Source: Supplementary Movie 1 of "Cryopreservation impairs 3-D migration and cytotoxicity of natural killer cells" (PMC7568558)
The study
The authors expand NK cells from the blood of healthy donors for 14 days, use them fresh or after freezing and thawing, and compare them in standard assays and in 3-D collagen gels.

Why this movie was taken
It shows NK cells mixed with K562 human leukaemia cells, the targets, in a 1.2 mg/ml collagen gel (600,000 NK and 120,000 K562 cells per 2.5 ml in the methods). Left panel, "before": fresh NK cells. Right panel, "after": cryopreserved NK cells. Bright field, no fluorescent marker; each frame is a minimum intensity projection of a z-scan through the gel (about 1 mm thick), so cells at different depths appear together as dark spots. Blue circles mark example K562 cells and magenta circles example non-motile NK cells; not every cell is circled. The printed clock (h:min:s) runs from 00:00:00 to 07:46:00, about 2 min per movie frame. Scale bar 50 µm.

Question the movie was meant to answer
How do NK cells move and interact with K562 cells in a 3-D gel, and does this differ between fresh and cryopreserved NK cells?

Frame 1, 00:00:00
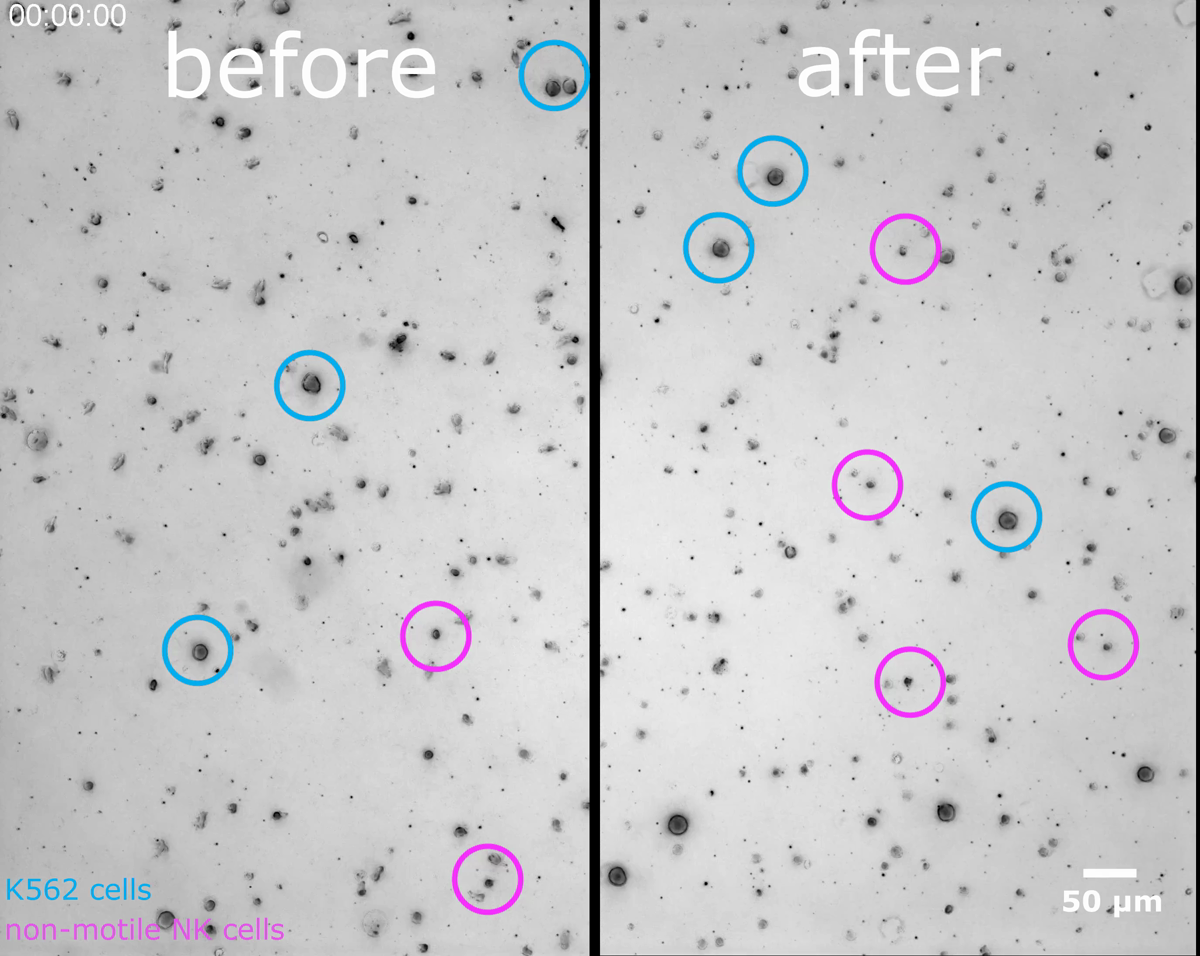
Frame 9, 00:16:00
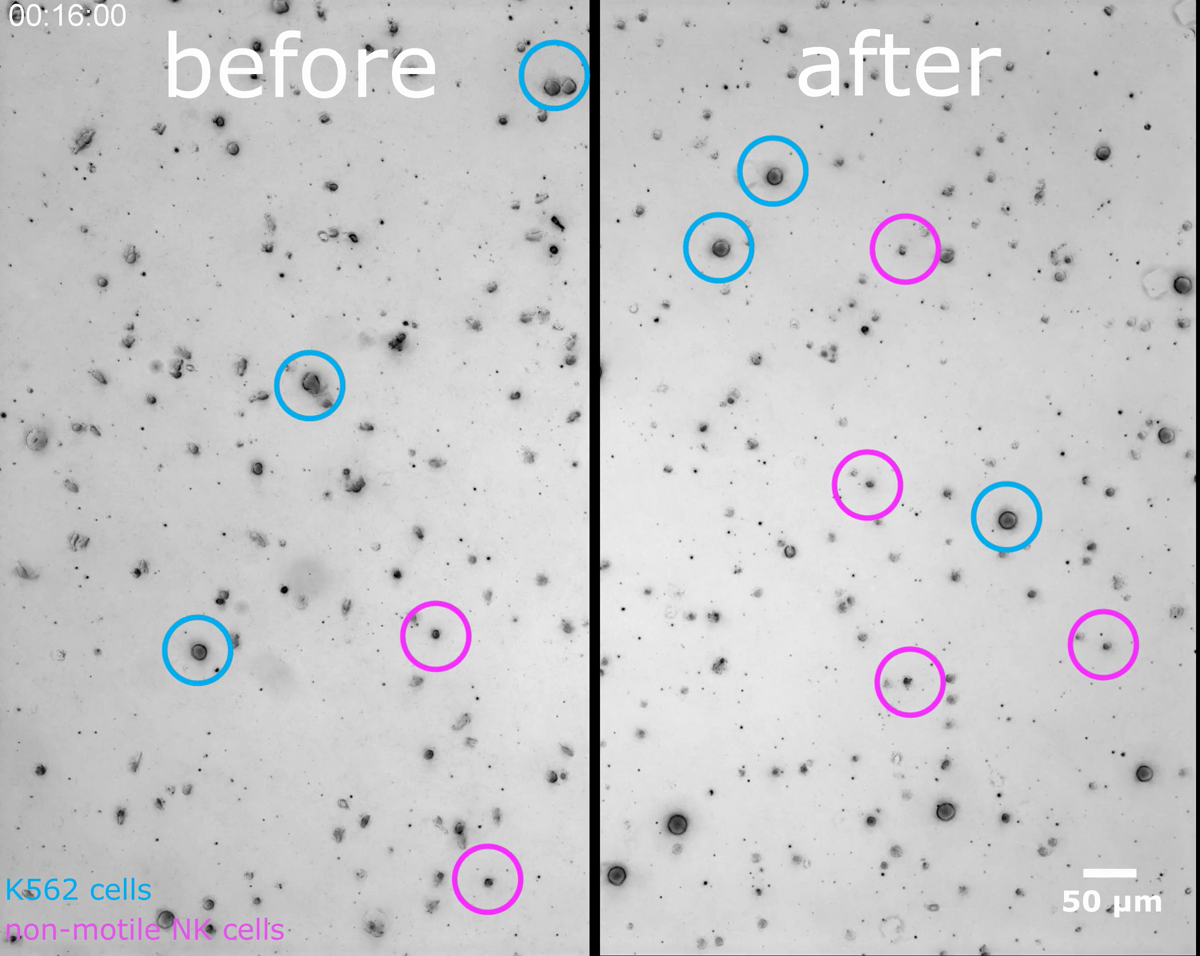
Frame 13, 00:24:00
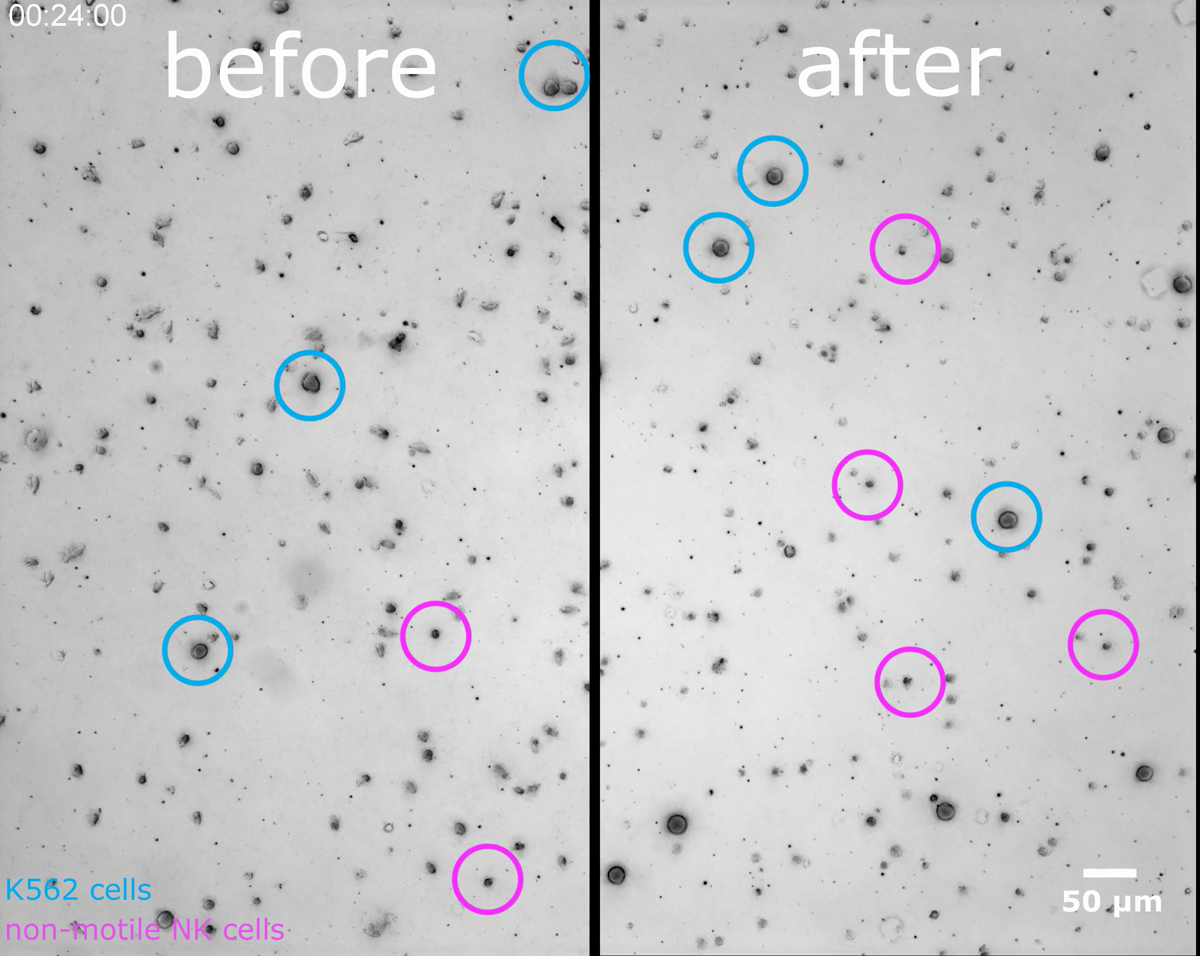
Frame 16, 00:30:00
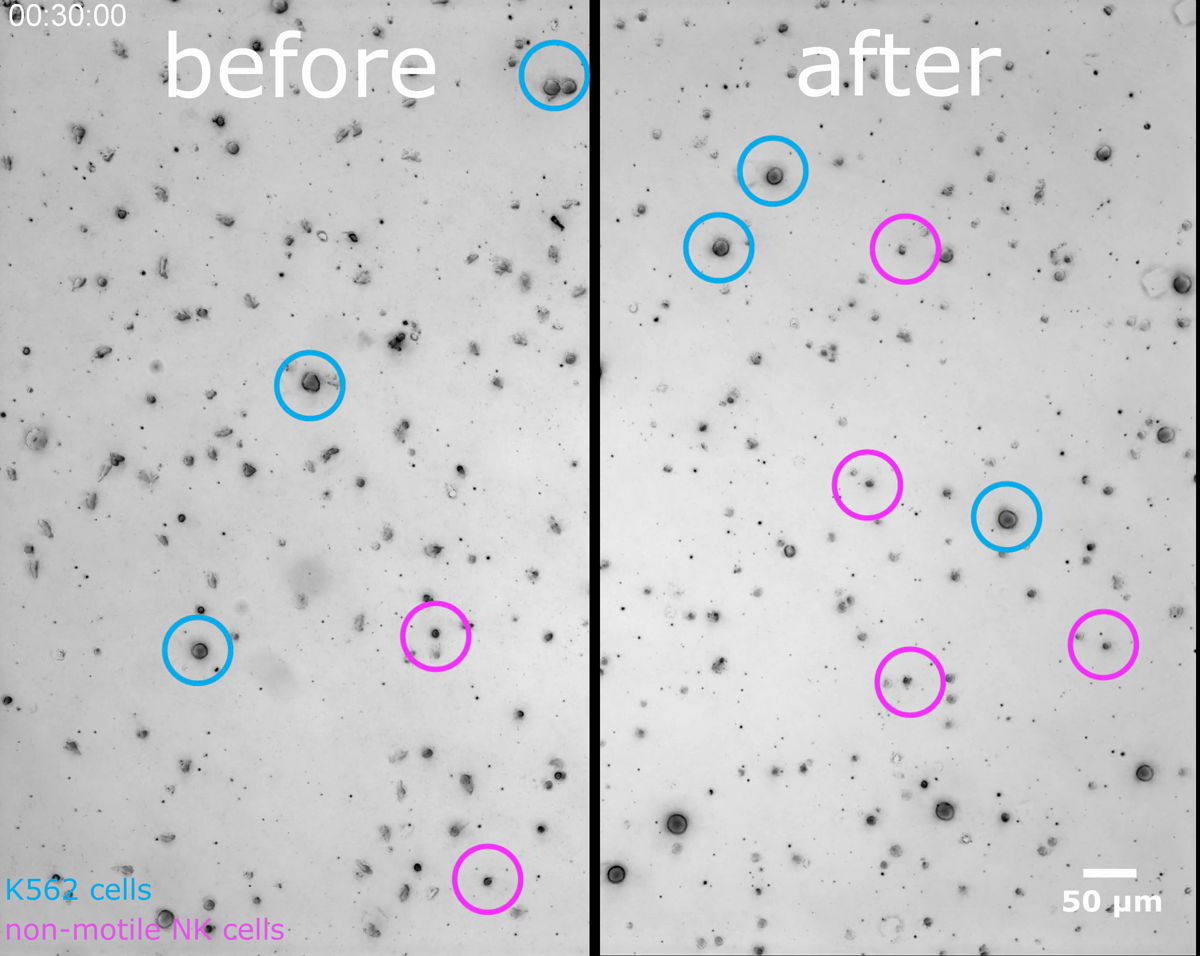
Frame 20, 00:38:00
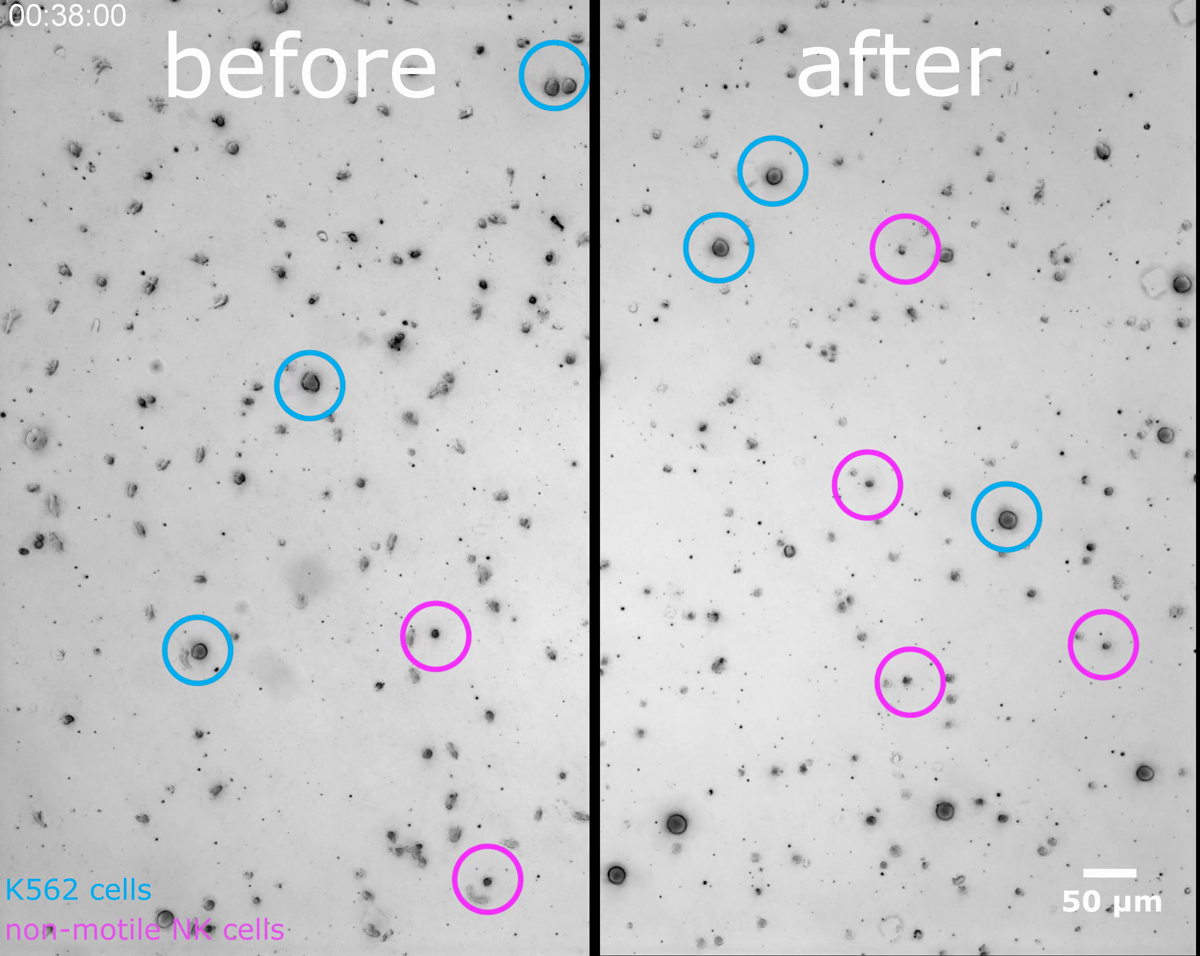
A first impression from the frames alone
Uncircled dark clump turns into a pale, swollen, thin-rimmed sphere: a possible early ballooning death missed by the notes. Seen: from 0:00 to about 1:06 this spot holds a dark, lumpy group of bodies. By about 1:16 it looks rounder and greyer. By about 2:10 to 2:40 it is a large, pale, smooth sphere with a thin rim, and it stays fixed in that form to the end. NK-sized bodies lie beside it at several times. Known: membrane damage by perforin or necrosis can swell and empty a cell, whereas apoptosis usually shrinks it. Inference: this may be a K562 attacked in an NK cluster that lysed by swelling, so it would be a second fresh-panel death with a different end state from the shrunken sphere in the touching pair. The identity of the clump is uncertain; it could also be clumped NK cells leaving a neighbouring ghost cell uncovered.

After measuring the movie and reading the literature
Dying clump slowly inflates into pale balloon
In one spot of this movie, a dark, knobbly and probably already dying cell becomes pale and inflates over several hours into a thin-walled balloon about the size of a living leukaemia cell, which looks like ordinary late-stage cell death.

Untested first: there is no cell label, death dye or z-plane, so what the object is, how it died and whether an NK cell was responsible cannot be settled from this movie. The claim covers one object.

The event itself is real. In the fresh panel, an uncircled dark body with small knobs sits still for the first 40 minutes while motile NK cells pass. Between about 0:44 and 1:10 the knobs merge and it begins to pale. From about 1:12 a thin membrane arc lifts from its upper side; by about 2:10-2:25 it is a pale sphere with a dark crescent below. The fitted rim grows from about 8 µm at frame 37 to 13 µm at frame 73 and 17 µm at frame 208, and the kymograph shows outward motion in four directions. Darkness over the site falls by more than half, while live, non-dividing K562 keep theirs. The first reader was right about swelling but wrong that the sphere stays fixed: it keeps growing and fading, and its rim is almost gone at the end.

The moving rim argues against a ghost merely being uncovered. The final size matches K562, not NK cells, although the first clear rim is NK-sized. I read it as a K562 already blebbing at frame 1 that went through secondary necrosis. NK-sized cells touch it at frames 25, 50 and 54, but it was abnormal earlier, so it should not be counted as a second observed killing.

Only 1 of 3 deaths followed balloons. The dead cell of the circled pair stays 10-11 px wide for the last 2.8 hours, and the Movie 3 target breaks into condensed pieces. Two pale, thin-rimmed spheres are already in the fresh field at frame 1. One enlarges slightly, from 20 to 22 px, and then loses its rim; the other could not be fitted. Such ghosts are therefore not unusual here.

The paper anticipates the range. Its death criteria include blebbing, shrinking, expanding and contrast change. Fig. 2d shows an attacked K562 turning pale, and Suppl. Fig. 11 shows a pale, round, dye-positive dead K562. The hours-long inflation is not described. In print, apoptosis followed by secondary necrosis with volume increase is documented for leukaemia targets of killer T cells (PMC9043813), and blebbing followed by ballooning for GSDME (PMC5216131), though GSDME is not always needed (PMC12697764). What remains new is one time course. Labelled K562, a caspase reporter and a membrane-impermeant dye would decide it.

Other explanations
1. Pale ghost present from the start, uncovered when dark NK cells leave (about 0.08). Against: the kymograph rim moves outward from about 4 to 9 µm radius; no body was seen to walk away. For: a minimum projection hides a small pale object beneath a dark one.
2. Clump of dying NK cells, or one NK cell ballooning (about 0.2). For: first clear rim about 8 µm, NK-sized; the knobs could be small cells. Against: final 17 µm matches K562; most knobs are smaller than NK cells.
3. Primary perforin lysis of a healthy K562 (about 0.05). Against: dark and blebbed before swelling, and hours long; Fig. 2d shows contrast loss within about 18 min.
4. Focus or drift artefact (about 0.02). Against: the bead and debris at the site do not change with it; depth is unknown.

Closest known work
Nearest opened: PMC9043813 (passages): human CTL on NALM6 leukaemia cells; secondary necrosis after apoptosis 'accompanied by an increase of the cell volume'; says apoptosis and necrosis were distinguished the same way earlier for NK cells. Same sequence; differs in killer, target and use of a caspase reporter.
PMC7568558 (source, opened): same assay; names expansion and contrast loss as death signs and shows pale dead K562; does not describe slow inflation of a blebbed corpse.
PMC5216131 (opened, passages): blebbing then ballooning through caspase-3-cut DFNA5/GSDME in macrophages and 293T. Same morphology; no NK cells, no K562.
PMC12697764 (opened but passages uninformative; title and abstract opening): secondary necrosis can occur without GSDME, so shape cannot assign the mechanism.
PMC6288192 (not opened; abstract opening only): GSDME and apoptotic cell disassembly in Jurkat and THP-1.
Left as new: only the measured time course, about 8 to 17 µm over 5.7 h, in one unlabelled object in collagen.

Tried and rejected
Threshold area of the whole clump falls with fading and halo loss (26 to 17 px equivalent diameter), opposite to the rim; it measures dark area, not the balloon, and was set aside. A first coarser rim fit jumped to the lower crescent after frame 163; replaced by the upper-arc fit, which itself failed in its last block. Pale polygons in the cryopreserved panel: rejected as ghosts, blurred, unchanging outlines without a body. The pair crop in a check was off-centre; replaced by a check, which shows no inflation. Ghost fits: A usable only to about frame 97, later fits jump to inner structure; B failed throughout (the circle misses the faint large rim), so no size is claimed for B. Searches for an NK/K562 ballooning time course gave no direct match.

